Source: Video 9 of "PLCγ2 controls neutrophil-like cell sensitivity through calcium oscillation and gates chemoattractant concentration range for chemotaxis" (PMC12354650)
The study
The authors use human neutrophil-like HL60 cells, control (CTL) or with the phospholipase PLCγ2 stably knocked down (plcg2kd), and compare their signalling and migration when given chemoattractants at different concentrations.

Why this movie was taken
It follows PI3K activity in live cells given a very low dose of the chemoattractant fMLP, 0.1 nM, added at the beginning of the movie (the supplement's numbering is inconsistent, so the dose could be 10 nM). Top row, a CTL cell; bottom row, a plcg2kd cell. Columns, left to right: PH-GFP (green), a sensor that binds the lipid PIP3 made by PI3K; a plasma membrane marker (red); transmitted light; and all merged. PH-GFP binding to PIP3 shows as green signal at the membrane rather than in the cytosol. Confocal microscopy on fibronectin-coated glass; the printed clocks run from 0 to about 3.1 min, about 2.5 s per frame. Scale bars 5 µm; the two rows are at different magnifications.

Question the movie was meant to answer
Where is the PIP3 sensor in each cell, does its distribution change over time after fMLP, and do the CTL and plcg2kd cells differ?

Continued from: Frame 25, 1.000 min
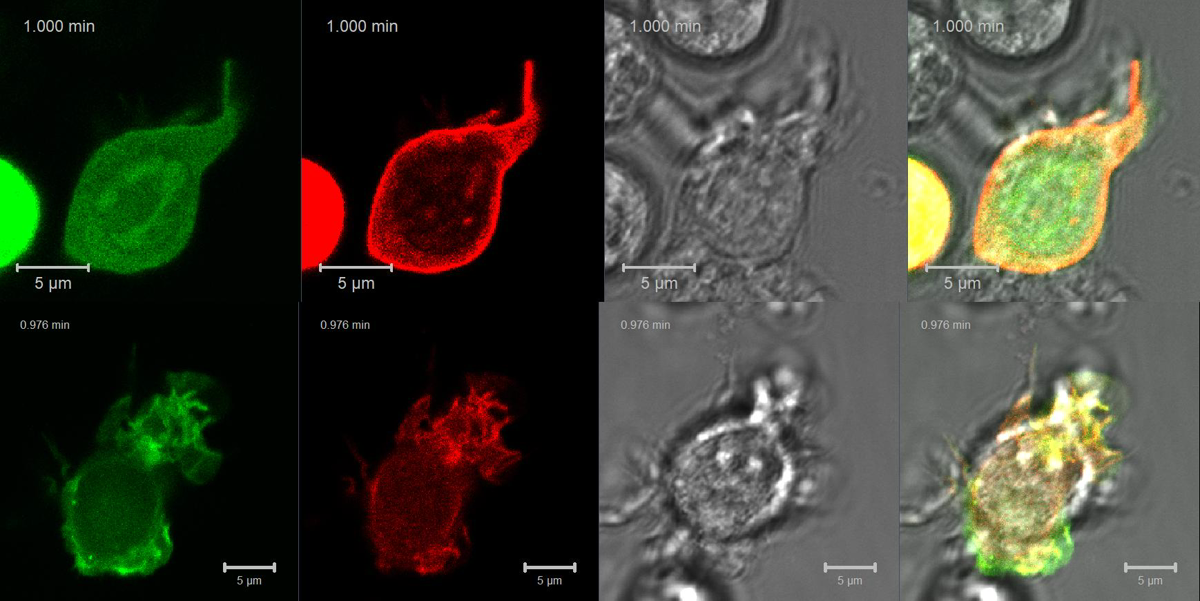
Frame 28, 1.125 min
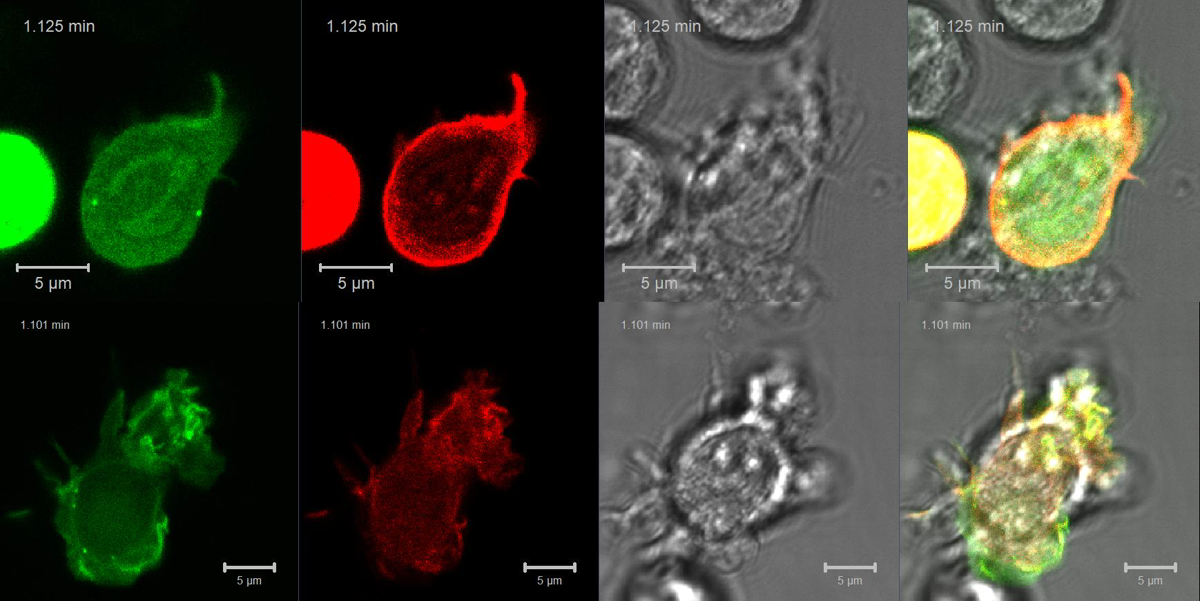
The plcg2kd cell may now be building PIP3 at a second site. Over about 5 s its branched shoulder folds draw into a denser cluster, and PH-GFP brightens along their outer edge while the membrane marker there does not. Stacked membrane alone would raise both, so I would soften my earlier view that stacking explains most of this signal. The tapered fin beside the folds stays relatively rich in marker and poor in sensor, so PIP3 enrichment is not common to every protrusion. The original ruffled skirt loosens into separate curved folds that keep their PIP3. A scan tear crossed the shoulder first, so a mechanical or focal contribution remains.

The CTL cell loses its last basal corner, probably through cortical contraction, as its extension curls and a thin, marker-rich spike appears on the flank. Two PH-GFP puncta appear together near opposite edges and persist for at least two frames, probably vesicles or tiny PIP3 patches. The rim between them gains no sensor, so there is still no global PIP3 response.

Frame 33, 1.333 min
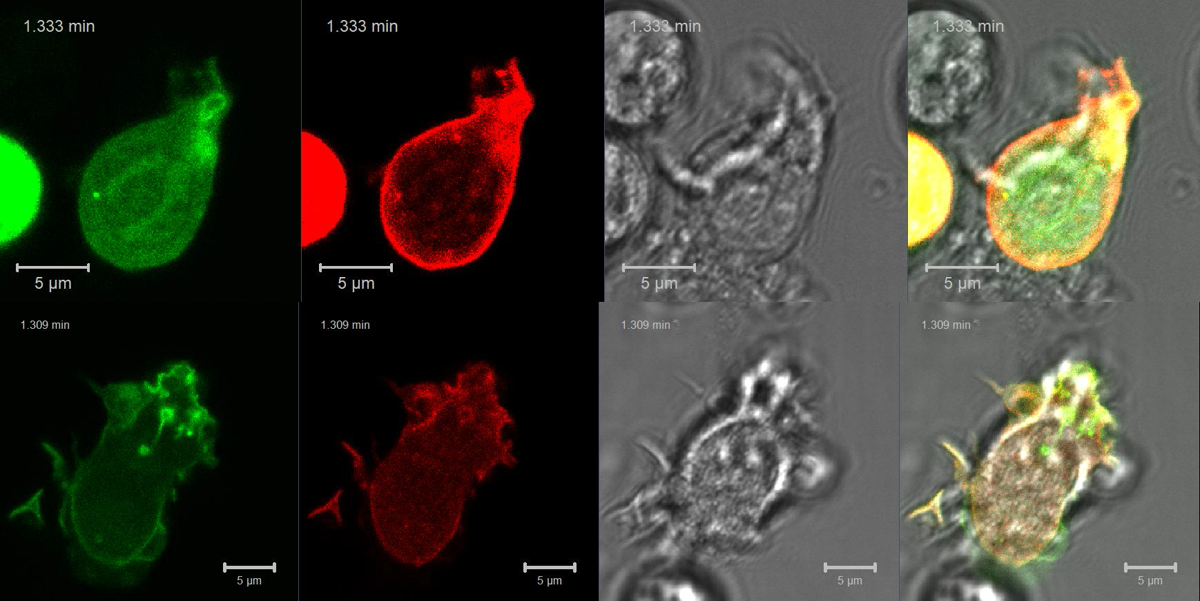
The CTL cell now shows its first substantial local PH-GFP enrichment, at the base of its long extension. The extension first withdraws to a stub over about 7 s; a small sensor spot then marks the stub, and within one more frame it spreads into a bright patch with a faint membrane veil beyond it. By the next frame the patch has opened into a small ring beneath a webbed, looped ruffle. A local PI3K burst driving actin into a ruffle or macropinocytic cup could produce this sequence, but the membrane marker brightens too, so folding contributes. The rest of the rim gains no sensor, so this is at most a focal response.

The plcg2kd cell appears to swap its PIP3-rich end: the original skirt dims while the shoulder folds stay bright and gain sensor-rich puncta, one of them joined to a fold by a thin bright thread, perhaps fold tips or endocytic tubules and vesicles. The switch starts midway through one scan and is complete in the next, when the interior loses about 40% of its sensor and previously unseen thin fibres sharpen beside the cell. Transmitted light changes little, so a focal jump explains it better than polarity reversal. The shoulder puncta exceed the marker, which supports a second PIP3 site.

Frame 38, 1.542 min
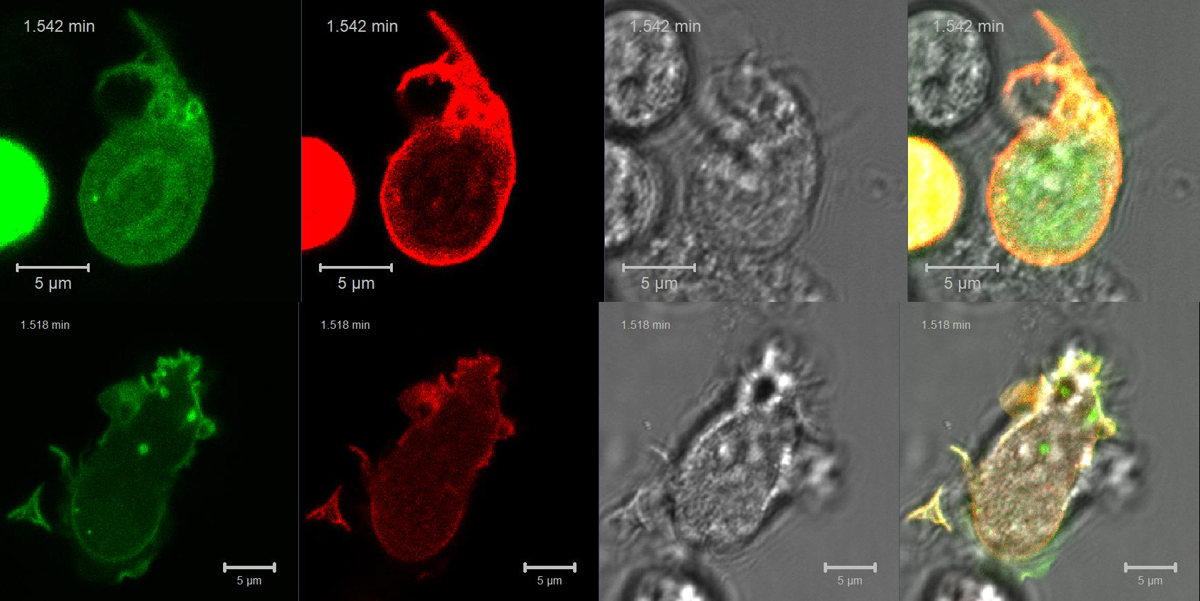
The CTL cell is rebuilding its protrusion without spreading PIP3 around its surface. Two processes rise from the stub and lengthen over about 12 s. One is straight and gains roughly 3 µm, a rate compatible with actin polymerization, while the other curls into an arch over the shoulder. The bright sensor area at their base shrinks to roughly a third over about 10 s, then begins to recover in the last frame, so the first PIP3 burst is mostly spent, but a small ring persists and further small rings with marker-poor centres appear beside it. These could be closing macropinocytic cups or cross-sections of folds, with PIP3 possibly confined to them. The long processes remain richer in marker than sensor, and the rest of the rim gains no PH-GFP.

The plcg2kd cell tightens its shoulder folds into a narrower cap around one round, dark cavity seen in transmitted light, perhaps a vacuole. A transient ring-shaped structure disappears as an adjacent flank spot brightens; fusion is possible but unproven. Scattered PH-GFP puncta become fewer, while a mid-cell punctum persists, probably a vesicle. The thin sensor rim and dim interior remain, so the genotypes still differ.

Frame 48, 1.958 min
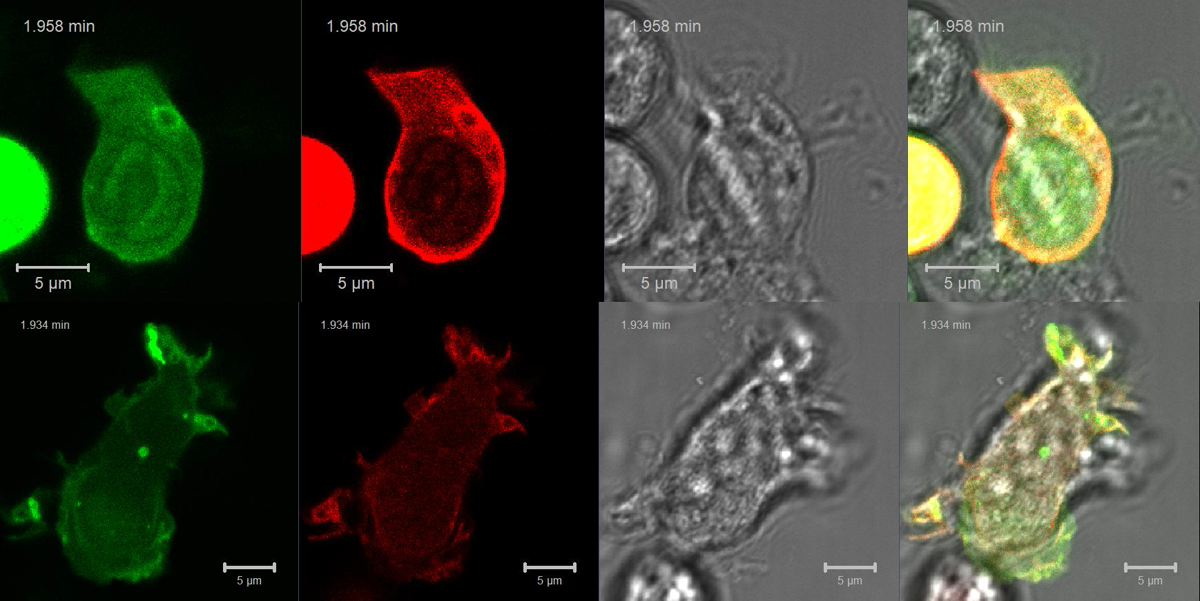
The CTL cell may be forming macropinosomes, with PIP3 raised only locally. Its arched process folds onto the shoulder within about 5 s, and sensor-rich rings stack beneath it in a second burst, larger than the first, that peaks at about 1.67–1.71 min. They then round into two membrane-bound compartments with clear lumens in transmitted light, which favours cups over my earlier alternative of fold cross-sections, although one optical section cannot show that they have closed. The bright sensor area around them shrinks about fourfold over the next 10–15 s, as phosphatases acting after the burst would do. In macrophages imaged in 3D, the PIP3 probe likewise peaks around newly sealed macropinosomes (PMC8355319). One ring then leaves the section, by movement or focus; the other keeps a faint sensor coat. The remaining extension swings over and broadens into a wedge that is not sensor-enriched, and the rest of the rim gains no PH-GFP.

The plcg2kd cell gathers PIP3 in a shoulder lobe that grows outward over about 15 s, with PH-GFP clearly exceeding the marker, strengthening the case for a second site. A sensor-rich skirt also expands at the opposite end, so the apparent switch I described at 1.333 min was probably focal. PIP3 thus stays raised at both ends, with no single front.

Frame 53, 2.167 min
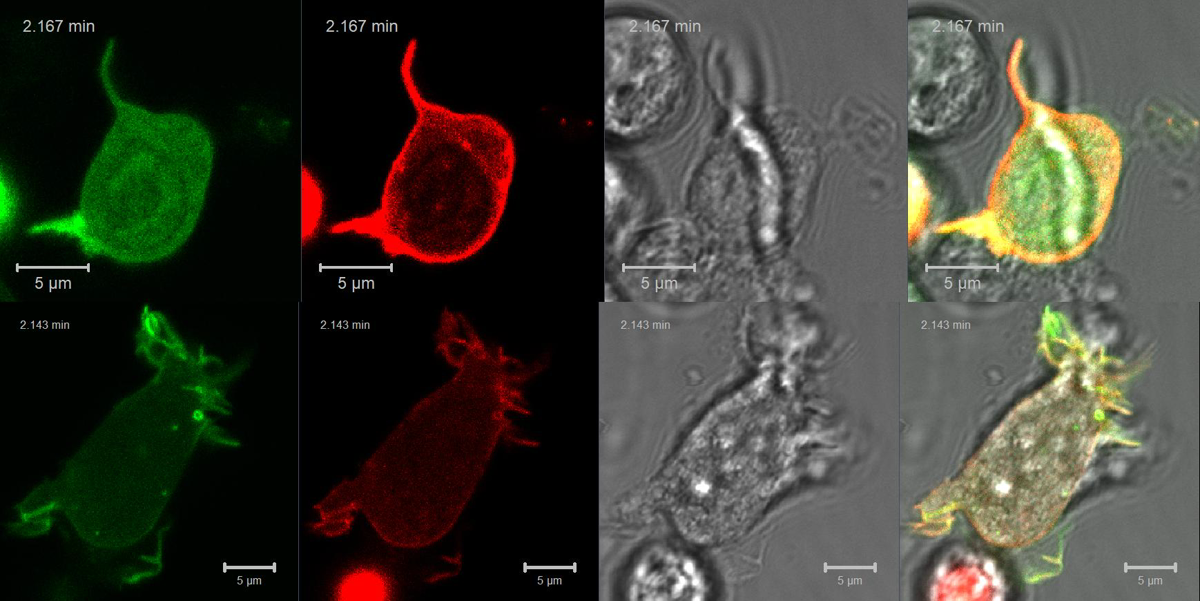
The CTL cell raises PH-GFP locally again, now in a new protrusion at the end opposite its shoulder. A small bump grows about 4 µm within roughly 8 s, a plausible rate for fast actin polymerization, and stays sensor-rich at its base. The membrane marker is also intense there, so folding contributes. The marker-rich process at the other end thins and lengthens with little sensor, so protrusion alone does not bring PIP3. The remaining shoulder ring sharpens briefly, flattens against the edge and vanishes within about 8 s. It may have reopened, fused with the surface or left focus. The rest of the rim gains no sensor.

The plcg2kd cell keeps PIP3 mainly in its folds: the shoulder lobe opens into loops, and a sensor-rich, marker-poor ring appears among flank spikes and persists, probably a macropinocytic cup or vesicle. The long-lived mid-cell punctum resolves into a small ring, as a vesicle with a sensor-bearing membrane would, then fades within two or three frames. Its loss coincides with a focal change: the skirt thins almost away and a neighbour brightens over the same few frames, so sudden PIP3 loss is not shown in either place.

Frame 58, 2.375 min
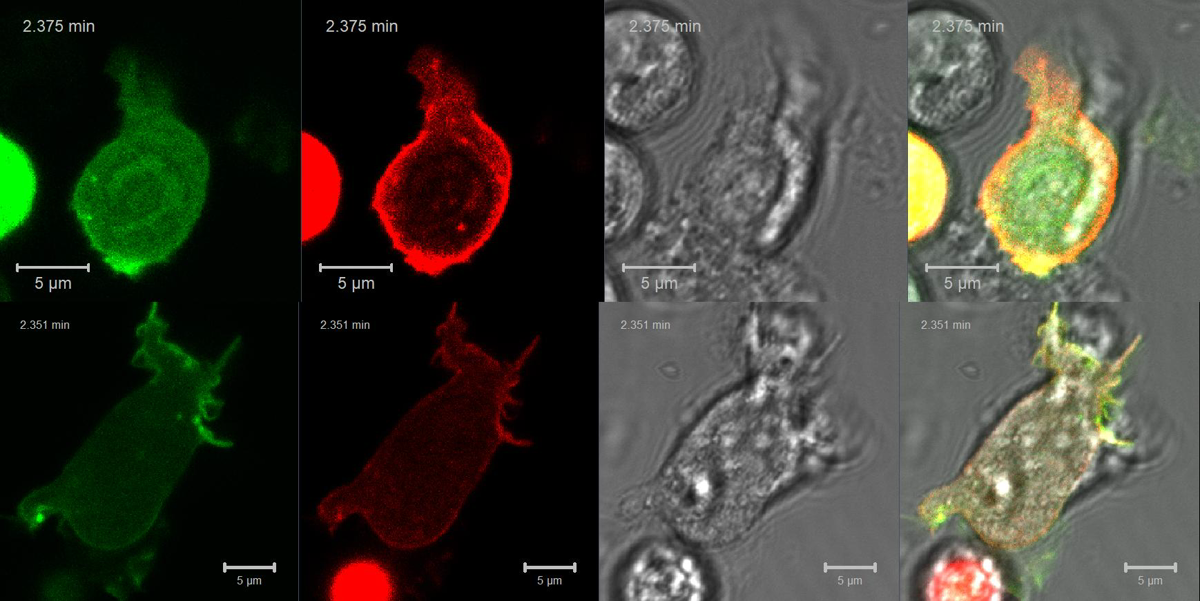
The CTL cell shifts its PH-GFP-rich site along the edge rather than spreading PIP3 around the surface. The side protrusion withdraws over about 8 s, leaving small sensor-bright puncta just inside its base that weaken, perhaps endocytic vesicles or collapsing folds. As it disappears, a new sensor-rich bump forms a few micrometres along the rim and strengthens over the last two frames. Short-lived PI3K and actin patches, one fading as another ignites, would explain this, but the membrane marker is also intense there, so folding contributes. The opposite process shortens, then widens within one frame into a diffuse, sensor-poor veil, perhaps spreading membrane or a focal change.

The plcg2kd cell keeps PIP3 along its thin rim and remaining folds. Its shoulder loops collapse into a narrower lobe, a straight flank spike emerges, and the flank ring shrinks to puncta, as a closing cup or a shifting section could produce. The opposite skirt compacts into a rounded knob with bright spots. The interior stays dim, so the genotypes still differ.

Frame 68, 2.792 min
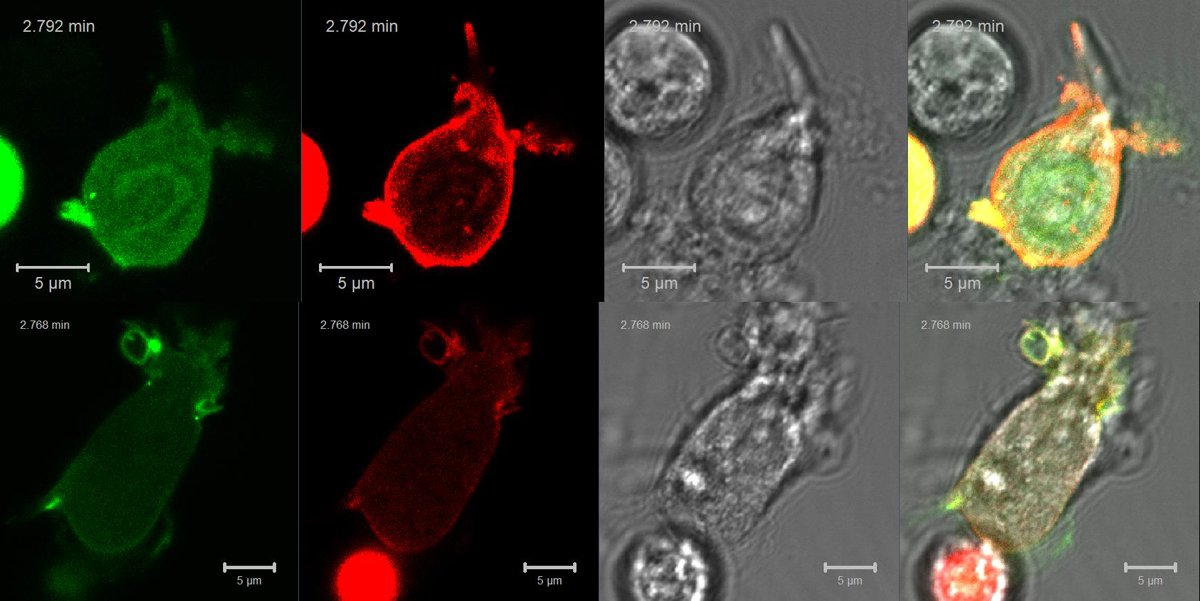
The CTL cell moves its PH-GFP-rich site back along the rim, still without a global PIP3 response. The basal bump flattens and loses sensor over about 20 s, while a corner forms where the earlier side protrusion had withdrawn. That corner then extends roughly 2 µm in the last 5 s and becomes strongly sensor-rich. This second exchange supports transient, local PI3K-actin patches, though the near-saturated marker there means folding could contribute. At the opposite end, the veil gathers into a hooked fold that partly collapses, and a long process swings into focus; both are marker-rich and sensor-poor, so PIP3 marks only some protrusions.

The plcg2kd cell opens its shoulder lobe into a sensor-rich ring about 3 µm wide, which persists for at least 7 s and brightens at its junction. Its lumen is darker than the cytosol, favouring a fluid-filled macropinocytic cup over a bleb, but closure is not shown. The flank folds condense and the opposite knob narrows to a sensor-rich spike, leaving PIP3 enrichment at separate sites.

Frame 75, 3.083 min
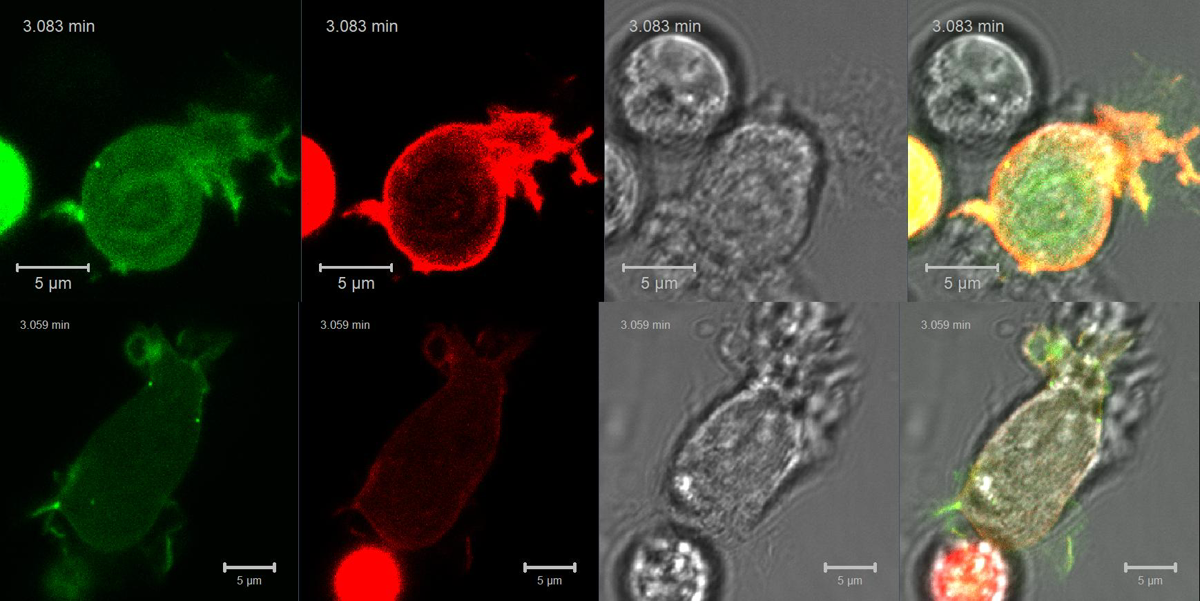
The CTL cell builds its largest protrusion of the movie with little PIP3. Over about 17 s, the shoulder veil spreads into a branched web while the hooked fold flattens and the long process sinks out of view. The web is intense in membrane marker but close to cytosol level in PH-GFP, at most about 15% above it in the last frame, so Rac-actin spreading here probably needs little local PIP3, although focus may expose some of it. The opposite, sensor-rich process lengthens to about 3–4 µm, then thins and shortens as its PH-GFP weakens, another short-lived patch.

The plcg2kd cell loses its brightest PIP3 site: the spot where the ring joins the shoulder stays saturated until about 2.93 min, then falls steeply by 3.02 min while the marker ring persists, suggesting local PIP3 removal or sensor release. The marker at that spot also weakens, though less, so part of the loss may be membrane leaving the plane. The flank folds reduce to puncta. The ring stays attached, so cup closure remains unproven. Sensor-rich spikes persist at the far end, beside a thin rim and dim interior.

Neither cell shows a sustained, rim-wide response clearly timed to fMLP; the genotypes differ mainly in standing PIP3 distribution, in one cell each.

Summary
FMLP acts through FPR1 and Gi to activate PI3K, which converts PIP2 to PIP3; phosphatases reverse this, and PLCγ2 uses the same PIP2. PH-GFP reports where PIP3 accumulates. fMLP probably reached the plcg2kd cell at about 0.035 min; the CTL cell was disturbed at 0.042 and, more strongly, at 0.250 min.

The CTL cell kept PH-GFP mainly in its cytosol and nuclear region throughout. It drew in its basal stalk (by about 1.1 min) and rounded up, while small sensor-rich sites appeared and faded: a ruffle with rings at its extension's base (two bursts, 1.3 and 1.7 min), then protrusions at the opposite end (2.0–3.1 min). Its final broad web carried little PIP3.

The plcg2kd cell began with PIP3 enriched along one ruffled side. Its edge thickened around most of the circumference at 0.23–0.43 min, but interior sensor and marker rim brightened too. Shoulder folds appeared abruptly near 0.7 min, and their sensor rose relative to marker by about 1.1 min. The cell elongated, keeping PIP3 in a thin rim, folds, spikes and puncta. Focal jumps, folding and bleaching, which removed more than half of this cell's interior marker signal, limit intensity comparisons.

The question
The movie answers this partly. It shows location well. The CTL sensor is mostly cytosolic, with an average rim-to-interior ratio of about 0.9–1.3 throughout and only brief local enrichment. The plcg2kd sensor is at the border and in folds from 0.000 min, with a rim about twice its interior. The CTL cell therefore shows no rim-wide response. In the companion PH-GFP movie, thought to be 10 nM, a CTL rim rises from 0.95 to about 2.5 times its interior as the cytosol empties, so such a response would have been seen.

The plcg2kd distribution does change: folds at both ends carry sensor by 0.976 and 1.934 min, and the brightest sites have faded by 3.059 min. Yet its rim does not rise relative to its interior after stimulation, so a response to weak fMLP is not shown; the early thickening fits rounding or a shift of plane at least as well. Its high starting level could mean raised basal PI3K activity, but the companion movie's plcg2kd cell starts without rim enrichment and then recruits sensor, so this is not a constant feature. Uncertain dose and focus, with one cell per genotype, prevent attributing the difference to PLCγ2 loss.

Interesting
First, the CTL cell extends sensor-poor protrusions (1.000, 3.083 min) alongside sensor-rich ones. Rac-actin growth may need little local PIP3, or the web may be passively exposed membrane. In macrophages, ruffling continues when PI3K is inhibited, whereas macropinosome sealing fails (PMC8355319). I am moderately sure of the contrast, less of the cause. Imaging PH-GFP, a Rac sensor and F-actin in 3D with PI3K inhibition would test this.

Second, both cells form sensor-rich rings (CTL about 1.3–2.0 min; plcg2kd about 2.6–3.1 min). These could be macropinocytic cups with short PIP3 bursts; my confidence is low to moderate, because closure was not proven. Fluorescent dextran uptake with fast z-stacks would distinguish cups from folds.

Third, the plcg2kd cell holds PIP3 at several sites while elongating (0.976–1.934 min). Losing PLCγ2 might spare PIP2 or weaken calcium-dependent recruitment of the Ras inhibitor CAPRI; CAPRI-depleted neutrophil-like cells have raised basal Ras activity and greater sensitivity to weak stimuli (PMC9630474). Confidence is low. Unstimulated and vehicle-treated cells, PIP2 and Ras sensors, PI3K inhibition and PLCγ2 re-expression, across many cells, would test it.

